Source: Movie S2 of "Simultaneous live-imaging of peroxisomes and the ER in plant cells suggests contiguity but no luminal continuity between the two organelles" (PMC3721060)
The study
The authors film peroxisomes and the endoplasmic reticulum (ER) together in living Arabidopsis thaliana seedlings carrying fluorescent proteins targeted to both organelles, to examine how the two relate in space and time.

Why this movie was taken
It is part of the basic description of untreated wild-type cells, before drug, cold or mutant experiments. Single-panel confocal time-lapse of a double-transgenic plant. The ER lumen is green (most likely ss-mGFP5-HDEL) and peroxisomes are small yellow spots (YFP-PTS1, a matrix marker); the exact line is inferred from the colours and text. Three peroxisomes are the objects of interest. The large spindle-shaped bright bodies are probably ER bodies, which the paper describes and outlines in the matching figure. The source of the large red signal at the right is not stated. Timing is uncertain: the caption says 39 frames, 1 s apart, while the matching figure shows 13 frames about 8 s apart; the file contains repeated frames. No clock or scale bar is visible in the frames supplied.

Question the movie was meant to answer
How does each of the three peroxisomes move, if at all, and what does the ER around it do over the same period?

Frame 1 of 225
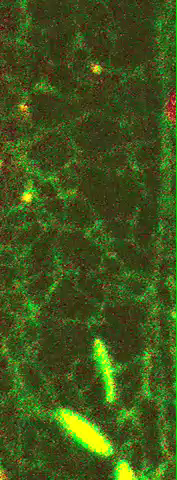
This appears to be the outer cytoplasm of a living, elongated Arabidopsis cell, probably epidermal, where a large vacuole usually presses the cytoplasm into a thin layer. The ER spreads through that layer as a network of tubules and small cisternae, seen here through the lumenal GFP as a faint, irregular mesh with denser strands running along the cell's length. Peroxisomes are single-membrane compartments for fatty-acid β-oxidation, photorespiration and peroxide handling, and YFP-PTS1 imported into their matrix marks three as compact spots. In other plant cells, myosin XI motors on actin drive both peroxisome movement and ER remodelling, so the two could move together through shared motors and streaming, or through physical tethering. The movie can test whether each peroxisome's movement matches that of its neighbouring ER.

At this moment two peroxisomes lie beside the ER-rich side of the cell, the lower one against a tubule or junction, while the third sits in a sparser area with only faint ER nearby. Such closeness at this resolution does not prove contact. The large spindles are probably ER bodies, ER-derived stores of β-glucosidase in Brassicaceae; their overlap with the peroxisome channel is likely bleed-through from very concentrated GFP. One frame cannot show which peroxisomes are moving.

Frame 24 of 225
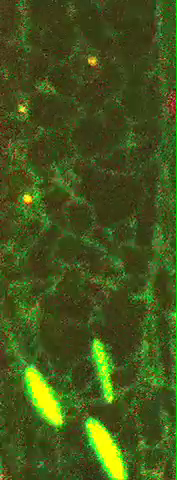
The cell is moving its organelles selectively rather than carrying the whole cytoplasm along. Two ER bodies travel up the cell in sequence, the leading one also shifting sideways and swinging first toward transverse and then steeply lengthwise, while the slender ER body nearby hardly moves. That contrast rules out simple sample drift and suggests local actomyosin pulling or streaming, with off-centre force or drag turning the leading body.

The peroxisomes differ too. The two on the ER-rich side stay almost in place, whereas the one in the sparse area creeps a short way up the cell and then pauses. A dense ER patch near the upper stationary peroxisome also persists, which fits a locally quiet region or anchoring. The mesh beside the lower one rearranges, with tubules and polygons in the central cytoplasm changing shape, so nearby ER can remodel without displacing that peroxisome. Faint, noisy ER around the creeping peroxisome leaves open whether the two move together.

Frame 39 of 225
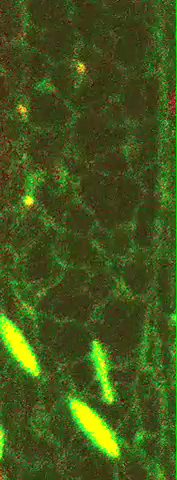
The sparse-area peroxisome has left its pause and changed course, shifting sideways toward the ER-rich side and slightly back down the cell. A short run, a pause and then a turn fit brief motor pulls or movement of the surrounding cytoplasm better than steady travel along one actin track. A faint ER strand now lies against it, so the two may be moving together, though the peroxisome could simply have reached ER already there.

The other two peroxisomes barely move. Beside the lower one, diffuse ER gives way to a denser strand rising from its position, while the neighbouring ER patch loses its broad shape. This strengthens the case that ER can remodel around a nearly fixed peroxisome; one persistent contact point could hold it, but contact is not resolved. The ER patch near the upper stationary peroxisome persists.

Two large ER bodies continue up the cell, the leader moving farther, and another enters behind them at the cell's side. The slender one stays put, so transport remains local.

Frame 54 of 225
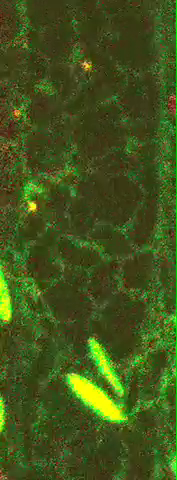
The cell now remodels ER around all three peroxisomes while each takes only a short step in its own direction. The sparse-area peroxisome reverses its last sideways move, leaving the ER strand to end at a small patch beside it. The upper one edges toward the cell's side while the neighbouring dense ER patch stays put, so that patch is unlikely to be holding it rigidly. These steps come mostly late in the interval, and their differing directions argue against sample drift.

Beside the lower peroxisome, separate ER patches become an arch around a gap, which then collapses into a patch with a side branch. The peroxisome and the adjoining ER shift down the cell together, suggesting tethering or shared local flow, though contact is still unresolved.

The slender ER body is no longer still: its lower end swings aside around a nearly fixed upper end as a large body draws close. Pushing or a shared local flow could turn it. The leading large body slides on to the cell's side, where part of it stays in view.

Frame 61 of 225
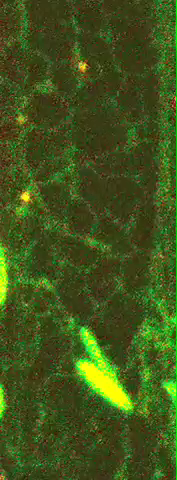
The cell rearranges its organelles in one sampled step after a run of near-identical frames, so path and speed within it are hidden. The three peroxisomes again move separately. The sparse-area one shifts slightly back toward the ER-rich side and now lies along a lengthwise ER strand. The upper one reverses, moving inward and down the cell while the nearby dense ER patch stays.

The lower peroxisome also reverses, up the cell and outward. The ER patch that lay above it has dispersed, leaving a small patch below it and thin strands above. This reshuffling weakens the earlier hint that peroxisome and ER patch move as a unit; loose or renewable contact, or shared actomyosin forces, would fit better.

The large ER body advances up the cell until its image overlaps the slender one, which glides lengthwise toward an ER strand. That direction fits pulling along actin or local flow better than pushing alone, though contact could contribute.

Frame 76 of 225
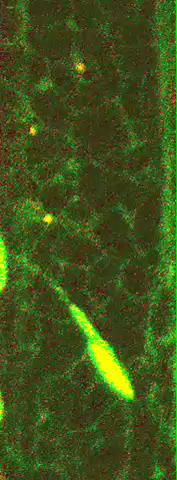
The cell now shifts the two previously quiet peroxisomes inward and down the cell, at different times. The lower one makes most of its move first, then slows on a diagonal ER strand, with an ER patch extending behind it; the upper one barely moves at first, then takes a larger step. Staggered timing suggests local motor pulls or bursts of flow rather than a single streaming event. The lower peroxisome probably follows a route shared with the ER, possibly along actin, though physical attachment is unresolved. The upper one leaves its neighbouring ER patch behind, further evidence against firm anchoring there. The sparse-area peroxisome, mobile earlier, stays nearly still while the lengthwise ER strand beside it shortens and fades, so quiet behaviour is a temporary state.

Meanwhile the slender ER body advances up the cell toward a strand that straightens in line with it. The large body swings into the same alignment and follows, consistent with a common track, drag or contact between them. Their motion opposes that of the two peroxisomes, so transport forces differ locally within this cytoplasm.

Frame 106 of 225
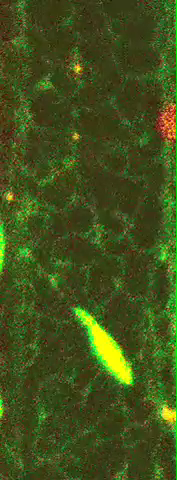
The cell has swapped which peroxisomes travel. The upper one on the ER-rich side runs sideways toward the cell's middle, starting slowly, making one long step, then pausing below the sparse-area peroxisome, which hardly moves beside its small ER patch. A burst followed by a stop suggests brief myosin pulling, probably along a crossing actin track, and no ER patch visibly travels with it.

The lower peroxisome reverses up the cell and outward, mostly early, then reaches the cell's side in a second step. It passes the ER patch that had trailed it and leaves that ER behind, so any attachment must be loose or brief. Between these two paths, separate ER patches join into a diagonal strand as neither peroxisome sits there, so ER remodelling does not need one.

The slender ER body has stalled and its leading strand fades, while the large body keeps sliding up over it, evidence against a rigid link. At the opposite margin, where an earlier smaller red signal has faded, a round red body, possibly a chloroplast, slides into view late in the interval and then stays there.

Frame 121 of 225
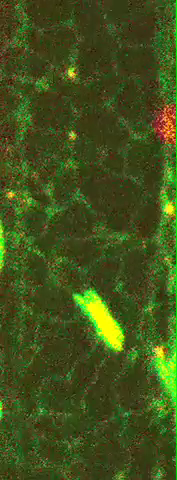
The cell now has all three followed peroxisomes in a quiet phase while traffic continues elsewhere. The upper one remains paused in mid-cell and the lower one at the cell's side, each shifting barely at all; the sparse-area one takes a small late step toward the ER-rich side. Around them the ER keeps remodelling: the diagonal strand breaks into patches, then junctions and a crossing strand appear in the central cytoplasm. Remodelling ER therefore need not drag peroxisomes along.

Along the opposite side, near the red body, several bright spots, probably other peroxisomes, change place between samples, too sparsely to follow individually. In other plant cells, thick actin bundles carry fast streaming, so this margin may be such a lane. A large, probable ER body also enters there.

The slender ER body resumes a slow advance; the large one moves faster, drawing its upper tip level beside it, which further argues against rigid coupling.

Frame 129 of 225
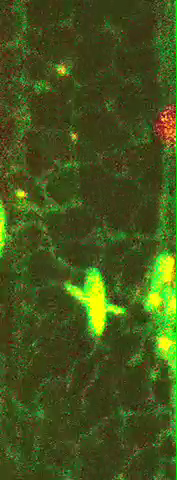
The cell breaks the quiet phase for two of its three peroxisomes, and again they move in opposite directions. The sparse-area one steps toward the ER-rich side, the lower one moves inward from the cell's side, and the mid-cell one stays paused. The lower one now lies close to ER strands framing a newly clear polygon, so it may be following ER or a shared actin route, though that ER could have formed independently.

The two central ER bodies turn in opposite senses, the large one lengthwise and the slender one more crosswise, until they cross. This argues against the common track suggested earlier and fits separate pulls or drag, perhaps at slightly different depths. A thin ER strand reaches the slender body's leading tip, a possible line of pull.

Along the opposite margin, an ER-rich mass containing several bright spots, possibly peroxisomes, has advanced up the cell, consistent with shared streaming there, while the red body stays put.

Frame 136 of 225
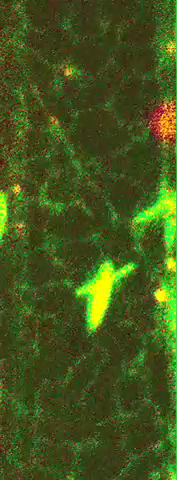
The cell sends the mid-cell peroxisome on a new run after its long pause, back toward the ER-rich side and up the cell, in a single sampled step that hides the route. It now lies on a diagonal ER strand not evident there before, so peroxisome and ER could have moved along the same actin track, or the strand may have formed independently. The sparse-area peroxisome instead steps away from the ER-rich side, and the lower one edges outward as the ER polygon beside it breaks into patches, so the lower one was not firmly coupled to that polygon.

The slender ER body pivots across the large one, its inner end swinging up the cell, while the large body tilts the opposite way. The strand at the slender tip is gone, which weakens my line-of-pull suggestion. Along the opposite margin, the ER-rich mass gives way to a branched ER arm reaching inward farther up, with bright spots rearranged, consistent with fast streaming.

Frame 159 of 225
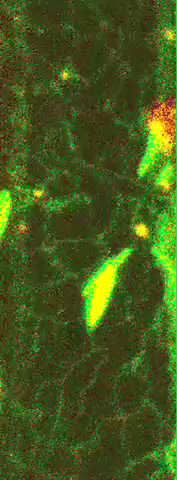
The cell carries the former mid-cell peroxisome up the ER strand it had just joined. A compact spot, probably that peroxisome, reaches the strand's upper end, continues up and outward as the strand fades, and can no longer be identified. This is the clearest sign so far of a route shared with ER, probably actin-guided, but the peroxisome outruns the visible strand, so it needs no moving ER patch to carry it.

The lower peroxisome reverses inward with growing steps and ends beside an ER patch that was already there, while a fainter neighbouring spot and the sparse-area peroxisome barely move.

Along the opposite margin, what I called a branched ER arm now looks like a tapered ER body: it travels up the cell, fastest at the end, until it overlaps the stationary red body. A bright spot, possibly a peroxisome or a cluster, follows upward and leaves the margin. The crossed central ER bodies swing into near alignment with little net travel, so pivoting there is separate from the marginal streaming.

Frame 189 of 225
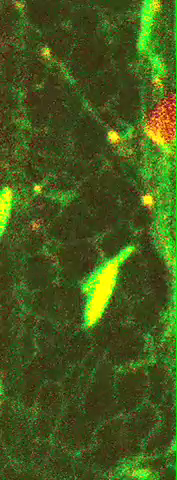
The cell now sends a train of organelles up the opposite margin. The bright spot, probably a peroxisome, runs up and inward with shortening steps, while a second follows up the margin at a steadier pace as an ER tongue beside them also advances. The tapered ER body passes the stationary red body, trailing a kinked ER tail, which suggests pulling from its front. Shared actomyosin streaming would explain this lane.

The sparse-area peroxisome, quiet at first, moves late, up and toward the ER-rich side. Early in the interval a thin, faint ER tubule already crosses the central cytoplasm beside it, parallel to the route the bright peroxisome will take. The tubule slides sideways and strengthens until it joins the two peroxisomes in one continuous strand, in line with their latest steps. Since the tubule was there first, the peroxisome need not have drawn it out; both may have shifted onto one actin track, though contact is unresolved.

A compact spot reappears near the cell's ER-rich side, beyond where the upper peroxisome was last seen, and stays there. It is probably that peroxisome, now paused.

The lower peroxisome stays beside its persisting ER patch while its fainter neighbour drifts inward. The aligned central ER bodies barely move, so streaming remains local.

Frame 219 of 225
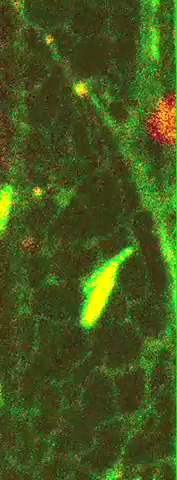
The cell turns the strand into a busy lane while a peroxisome already on it stays almost still. The bright marginal peroxisome resumes its run with lengthening steps and overtakes the sparse-area one: a blurred signal appears briefly farther along the strand, then is lost, while the spot left behind keeps the sparse-area peroxisome's dimmer brightness. An identity swap is therefore unlikely. Sharing a route does not force two peroxisomes to move together, so motor engagement or tethering probably differs between them, or the route holds several filaments. The second peroxisome leaves the margin and runs through nearly the same positions, fastest midway and then slowing. Successive runs favour a pre-existing route, probably an actin bundle.

The ER persists along that route, continues to the paused spot near the ER-rich side, and thickens into a continuous arm from the marginal cytoplasm. A small ER thickening moves ahead of the second peroxisome until the two nearly meet, suggesting shared direction but not fixed linkage.

An elongated ER-rich body slides up past the stationary red body. The lower peroxisome stays beside its reshaping ER patch, its fainter neighbour drifts down and outward, and the central ER bodies barely move.

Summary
The cell's thin outer cytoplasm holds ER, peroxisomes and ER bodies that move semi-independently, probably on local actomyosin. All times are frame numbers: the file holds only 30 distinct images, each repeated seven or eight times, so the true duration is uncertain (about 29 s at the caption's 1 s spacing, over 90 s by the figure). Through frame 61, the three followed peroxisomes made short, unsynchronised steps while the ER around them rearranged. By frames 76–106, the two quieter peroxisomes had travelled: the upper one ran to mid-cell and paused, and the lower one moved inward, then back to the cell's side. Around frame 121 all three were nearly still, yet the ER kept remodelling. By frame 136 the former mid-cell peroxisome lay on a new ER strand, and by frame 159 it had run along it and beyond; a spot that is probably the same one then sat farther up, near the ER-rich side. In frames 159–219, streaming at the opposite margin fed two other peroxisomes onto a diagonal ER strand, which thickened into a continuous arm; the first of them overtook the nearly still sparse-area peroxisome there. The central ER bodies advanced, pivoted, crossed and finally stalled.

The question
The movie answers this partly. Each peroxisome alternates pauses with short, reversible runs on its own schedule. The sparse-area one mostly oscillates, then moves upward late (189) and stays almost still as another passes it (211). The upper one is slow until 61, runs to mid-cell by 106, pauses, runs away along an ER strand (136–159), then probably pauses again. The lower one moves inward, outward and inward again (76, 106, 159), then stays beside a reshaping ER patch. ER often remodels around still peroxisomes (39, 121), and peroxisomes leave ER behind (76, 106), yet some runs follow ER strands (136–219). This supports shared routes with loose or transient association. In other plant cells, recruiting extra myosin to the ER speeds peroxisomes and Golgi but not mitochondria, which also suggests a specific ER link [PMC13680970]. Tethering is unresolved here, and coarse sampling and the uncertain identity of the upper peroxisome after 159 limit the answer.

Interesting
First, successive peroxisomes used nearly the same diagonal route as its ER strand became a thick arm (189–219), and a thin ER tubule lay parallel to that route by 166, before either arrived, then slid onto it. Organelle traffic and ER bundling may share one actin cable. One peroxisome overtaking another on it suggests that engagement with motors or tethers is set for each peroxisome. I am moderately confident of the shared route, less so of its cause. Imaging Lifeact with both markers, then adding latrunculin B or using myosin XI mutants, would test it.

Second, ER bodies pivoted and crossed with little net travel (129–159) while the margin streamed. Separate pulls at their ends could turn them, or drag from flow. The rotation is clear; the mechanism is a guess. Fast z-stacks with actin labelling and local laser cutting of actin could separate these explanations.

Third, a dense ER patch near the upper peroxisome's starting position stayed almost fixed from 1 to 129, long after that peroxisome left, but was not evident at 136. Persistent ER regions have been proposed as anchors to the plasma membrane in other plant cells [PMC4033215], so it could be an ER–plasma membrane contact site that was later released. Confidence is low, since focus change could explain its loss. Co-imaging VAP27 or NET3C would test this.

